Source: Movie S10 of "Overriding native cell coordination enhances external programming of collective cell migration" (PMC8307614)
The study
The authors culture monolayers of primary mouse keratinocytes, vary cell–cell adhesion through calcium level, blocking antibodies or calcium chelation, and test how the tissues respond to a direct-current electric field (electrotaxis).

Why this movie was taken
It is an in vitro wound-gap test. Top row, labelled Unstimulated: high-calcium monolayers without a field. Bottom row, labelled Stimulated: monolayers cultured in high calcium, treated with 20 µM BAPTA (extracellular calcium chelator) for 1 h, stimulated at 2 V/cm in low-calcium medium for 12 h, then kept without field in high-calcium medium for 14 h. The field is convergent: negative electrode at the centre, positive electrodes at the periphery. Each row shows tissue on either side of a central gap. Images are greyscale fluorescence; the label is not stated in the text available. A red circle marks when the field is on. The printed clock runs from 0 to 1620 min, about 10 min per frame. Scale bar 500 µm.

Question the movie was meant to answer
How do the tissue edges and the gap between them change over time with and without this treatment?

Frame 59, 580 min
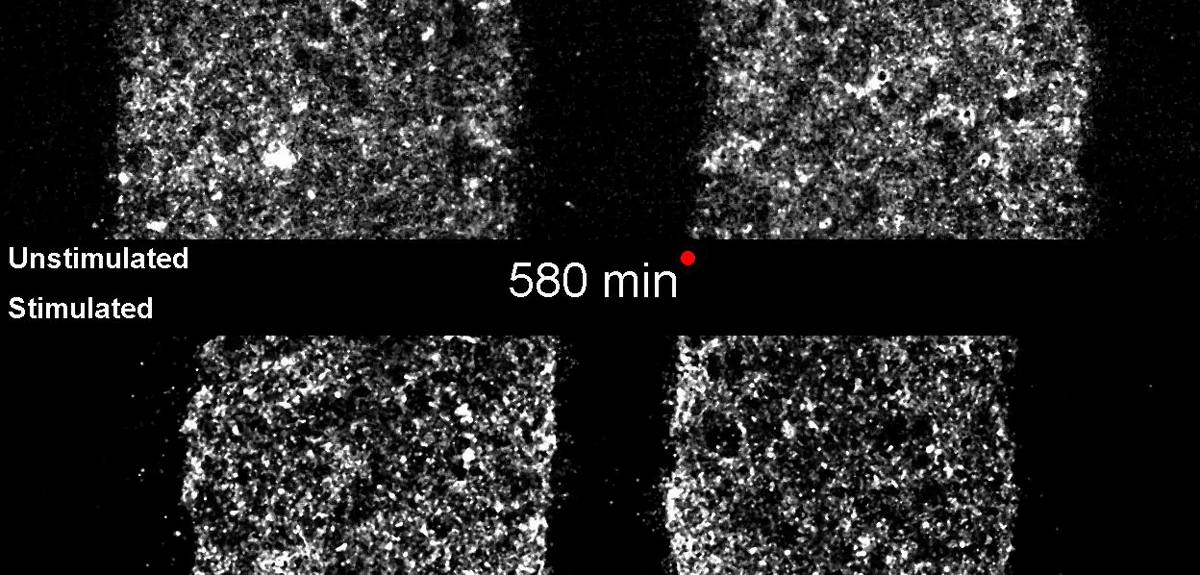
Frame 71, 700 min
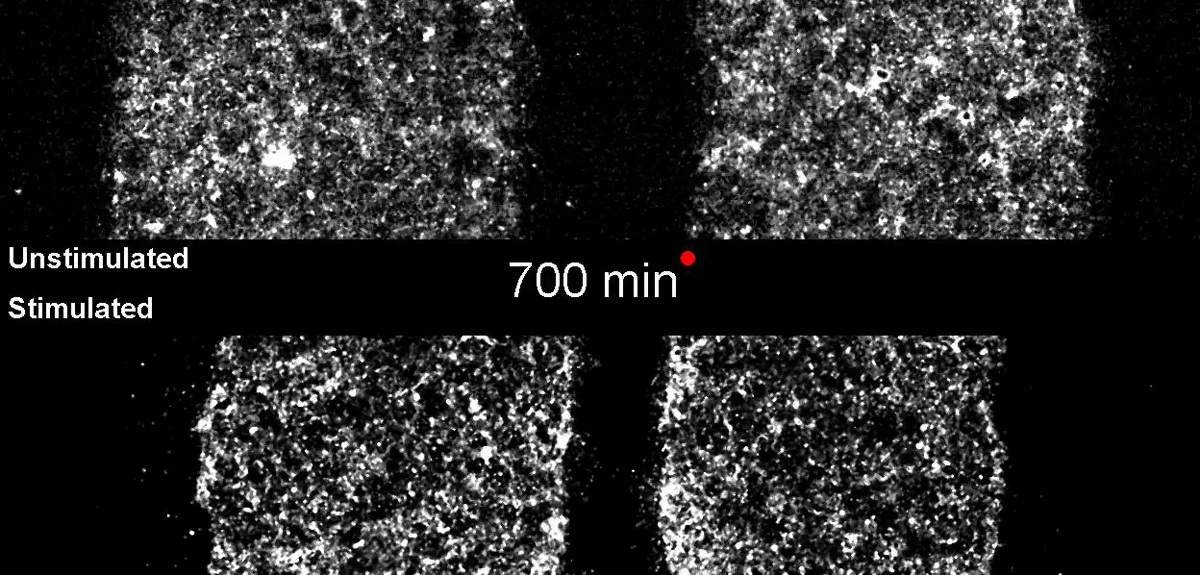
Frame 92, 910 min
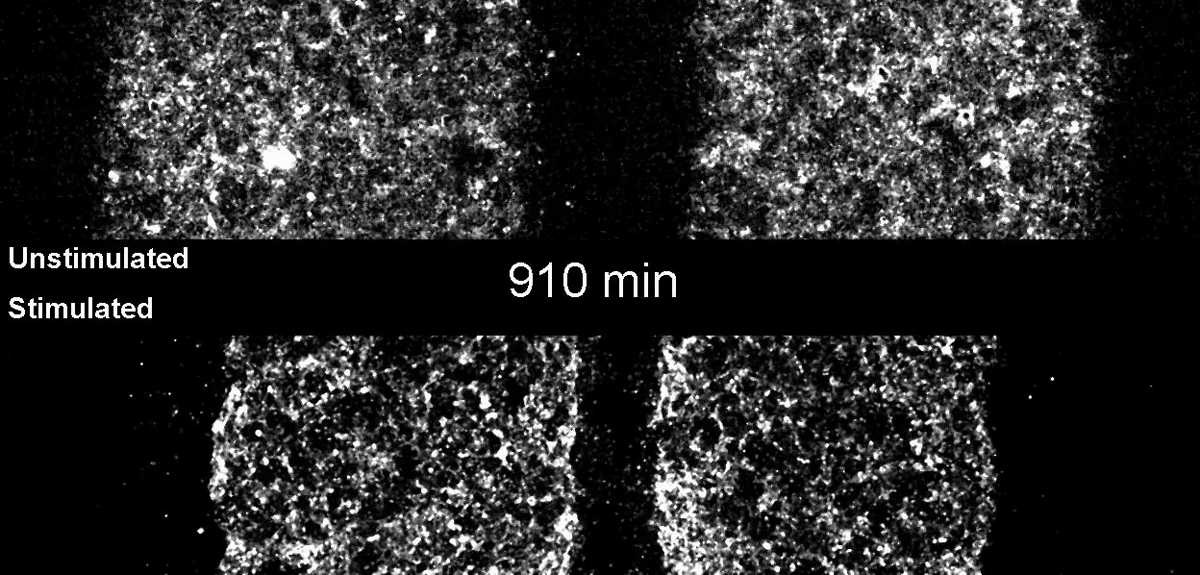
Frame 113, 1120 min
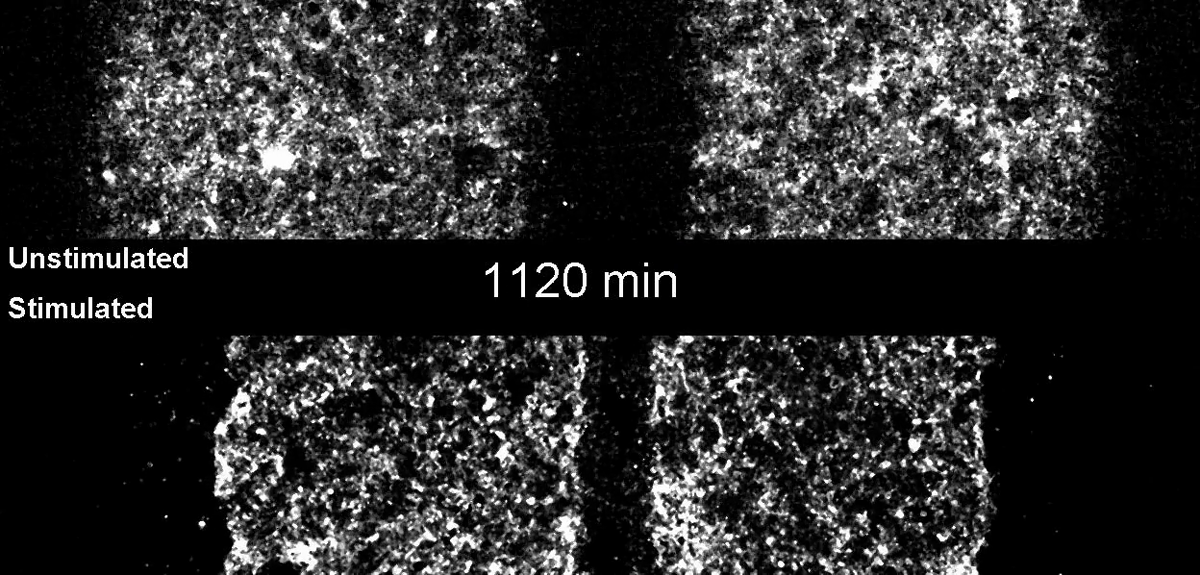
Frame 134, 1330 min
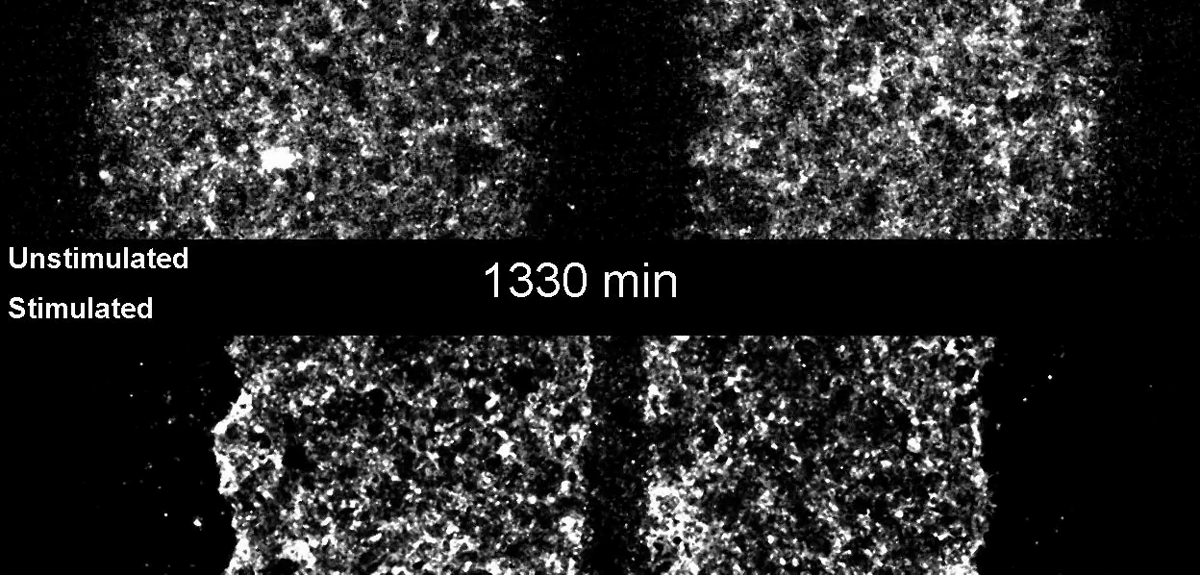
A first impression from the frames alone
A dim granular layer ahead of the bright tissue edge may be a second cell population or layer sliding out from beneath it. Seen: dim specks appear ahead of the treated fronts late in stimulation and grow into a faint layer across much of the gap, while the bright border stays distinct. They look dense next to a concave stretch of bright front around 780 to 910 min. Control edges also change from sharp to a bright margin with a dim fringe. Established: high-calcium keratinocytes can stratify, with basal cells attached to the substrate. Inference: the bright signal may come mainly from thick or upper cells, while thinner basal cells advance beneath or ahead, so the bright edge may not be the true tissue edge and the remaining gap may be overestimated. Debris, shed label or scattered light could also contribute.

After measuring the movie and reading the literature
Dim cells fill the wound beyond bright edge
In one treated skin-cell wound, the gap that still looks open fills with dim material that is probably thin, poorly dyed cells, and one companion tissue shows unstained tissue emerging past its damaged front edge when the electric field stops.

Limits first. The dye movie has no nuclei, phase image or depth, so whether the dim layer is cells, and whether it lies beneath another layer, is untested. My automatic cell count in companion Movie S9 failed its noise control and is withdrawn.

What is seen: in the one treated gap, a faint granular layer grows ahead of both inner fronts. After the field stops, the bright edge stands still for about 200 min (speeds -0.02 and +0.02 px/frame) while the faint edge goes on at +0.96 and -0.46. The bright-edge gap is still 62 px at the end, the middle-threshold gap 36 px, and only the faintest threshold closes; even then 68% of gap-centre pixels carry signal. The layer is widest beside the concave stretch of the left front. It is absent at both treated trailing edges and present at all four control edges. Specks behind the trailing edges stay still. During the field, however, specks in the fringe travel at the bright front's own speed, and in one of four front-windows the faint edge was slower. Material carried along by the front is therefore not excluded at that stage.

The likeliest reading is thin, poorly labelled cells. The authors say as much: dye was added at seeding, and convergent images were brightened because newly proliferated cells lack dye. Fig. 6B shows the gap filled and the text says the sheets merged. So the warning about an overestimated gap applies to the raw movie more than to the paper's plot. Flattening of edge cells probably adds to the dimness, and control fringes need nothing more.

One S9 tissue under the same calcium regime offers a hint towards 'from beneath'. A damaged band rides at the leading edge during the field. Afterwards it recoils while the unstained tissue ahead moves outward, and the area ahead grows 5.7-fold in 160 min while the other three edges do not grow. Enlarged frames show several rows of cell outlines where almost none were visible, and texture is only modestly coarser than behind. I infer that some cells were hidden within or under the band. Against a continuing flow from behind: tissue behind the band recoils too, expansion stops after about 3 h, and later all edges spread.

Linking that band to the bright rim in S10 is a guess: S10 has no damage dye, and its fringe starts during the field. Separate basal and suprabasal identities have no support here.

Verdict: observation confirmed; 'the bright edge is not the tissue edge' probable and already implied by the source; a layer sliding out from beneath is untested in S10 and indirect in one S9 tissue. Imaging nuclei, EthD-1 and membrane dye in z-sections across switch-off would decide.

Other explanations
Dye dilution by division as sole cause (authors' reason): 15%; seems too fast for a 5-8 fold dimmer layer, but clipping makes that ratio unreliable. It may contribute. 
Flattening and spreading of edge cells, without a second layer: 40% as a main contributor in S10. It fits control fringes without a field (4 of 4 edges) and the coarser S9 texture; against, treated trailing edges lack it. It is compatible with the best explanation. 
Basal under suprabasal layer: 12%; no keratin stain or section, and dye was given to the whole suspension at seeding. 
Debris or shed dye carried by the front: 12%; fits specks moving at front speed during the field; against, continued advance after field-off and absence at trailing edges. 
Scatter, focus, display scaling: 3%. Causes overlap and do not sum to one.

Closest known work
Nearest: PMC8307614 (source, opened): poorly dyed cells in the gap and the damaged band are reported; left as new is only that, in one S9 tissue, unstained tissue emerges ahead of the recoiling band after field-off. 
PMC7723264 (opened, passages): mouse scratch wounds; basal cells enter the wound while suprabasal cells stay static, and cells bypass hair follicles. Similar idea; in vivo, no field, no damaged rim. 
PMC8962779 (opened, passages): MDCK electrotaxis; recoil at non-leading edges and outward edge migration after field-off. Similar timing; no damaged band. 
PMC10013350 (opened, passages): convergent-field keratinocyte closure; no dim advance layer in the passages read. 
The authors' earlier convergent paper (SI ref. 3) was not found and not read.

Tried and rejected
Withdrawn: the S9 cell-body count (50 to 235 at constant density). In a control, pure noise gave 0.023 peaks/px2 against 0.021 in tissue, and doubling texture area lowered it only to 0.015. The count mainly follows area, so it does not exclude flattening. 
Replaced by texture scale: autocorrelation at 2 px is 0.29 ahead versus 0.19 behind, i.e. modestly coarser. 
Other findings against escape: tissue 20-80 px behind the band also recoils, so no inflow from behind was seen; area ahead of the band plateaus after frame 74, so it is a burst of about 3 h; after frame 80 band and fringe drift together (+0.96 vs +0.67 to +0.80, then +0.83 vs +0.87); bottom, top and left edges of S9 also grow later (frames 80-139) with no such band, so ordinary edge spreading also occurs. 
Still debris and scatter rejected for the layer as a whole; front-carried debris not excluded during the field. Control background (2-3 grey) makes its lowest-threshold edges unreliable. Nine literature searches covered titles and abstracts only and found no matching report.

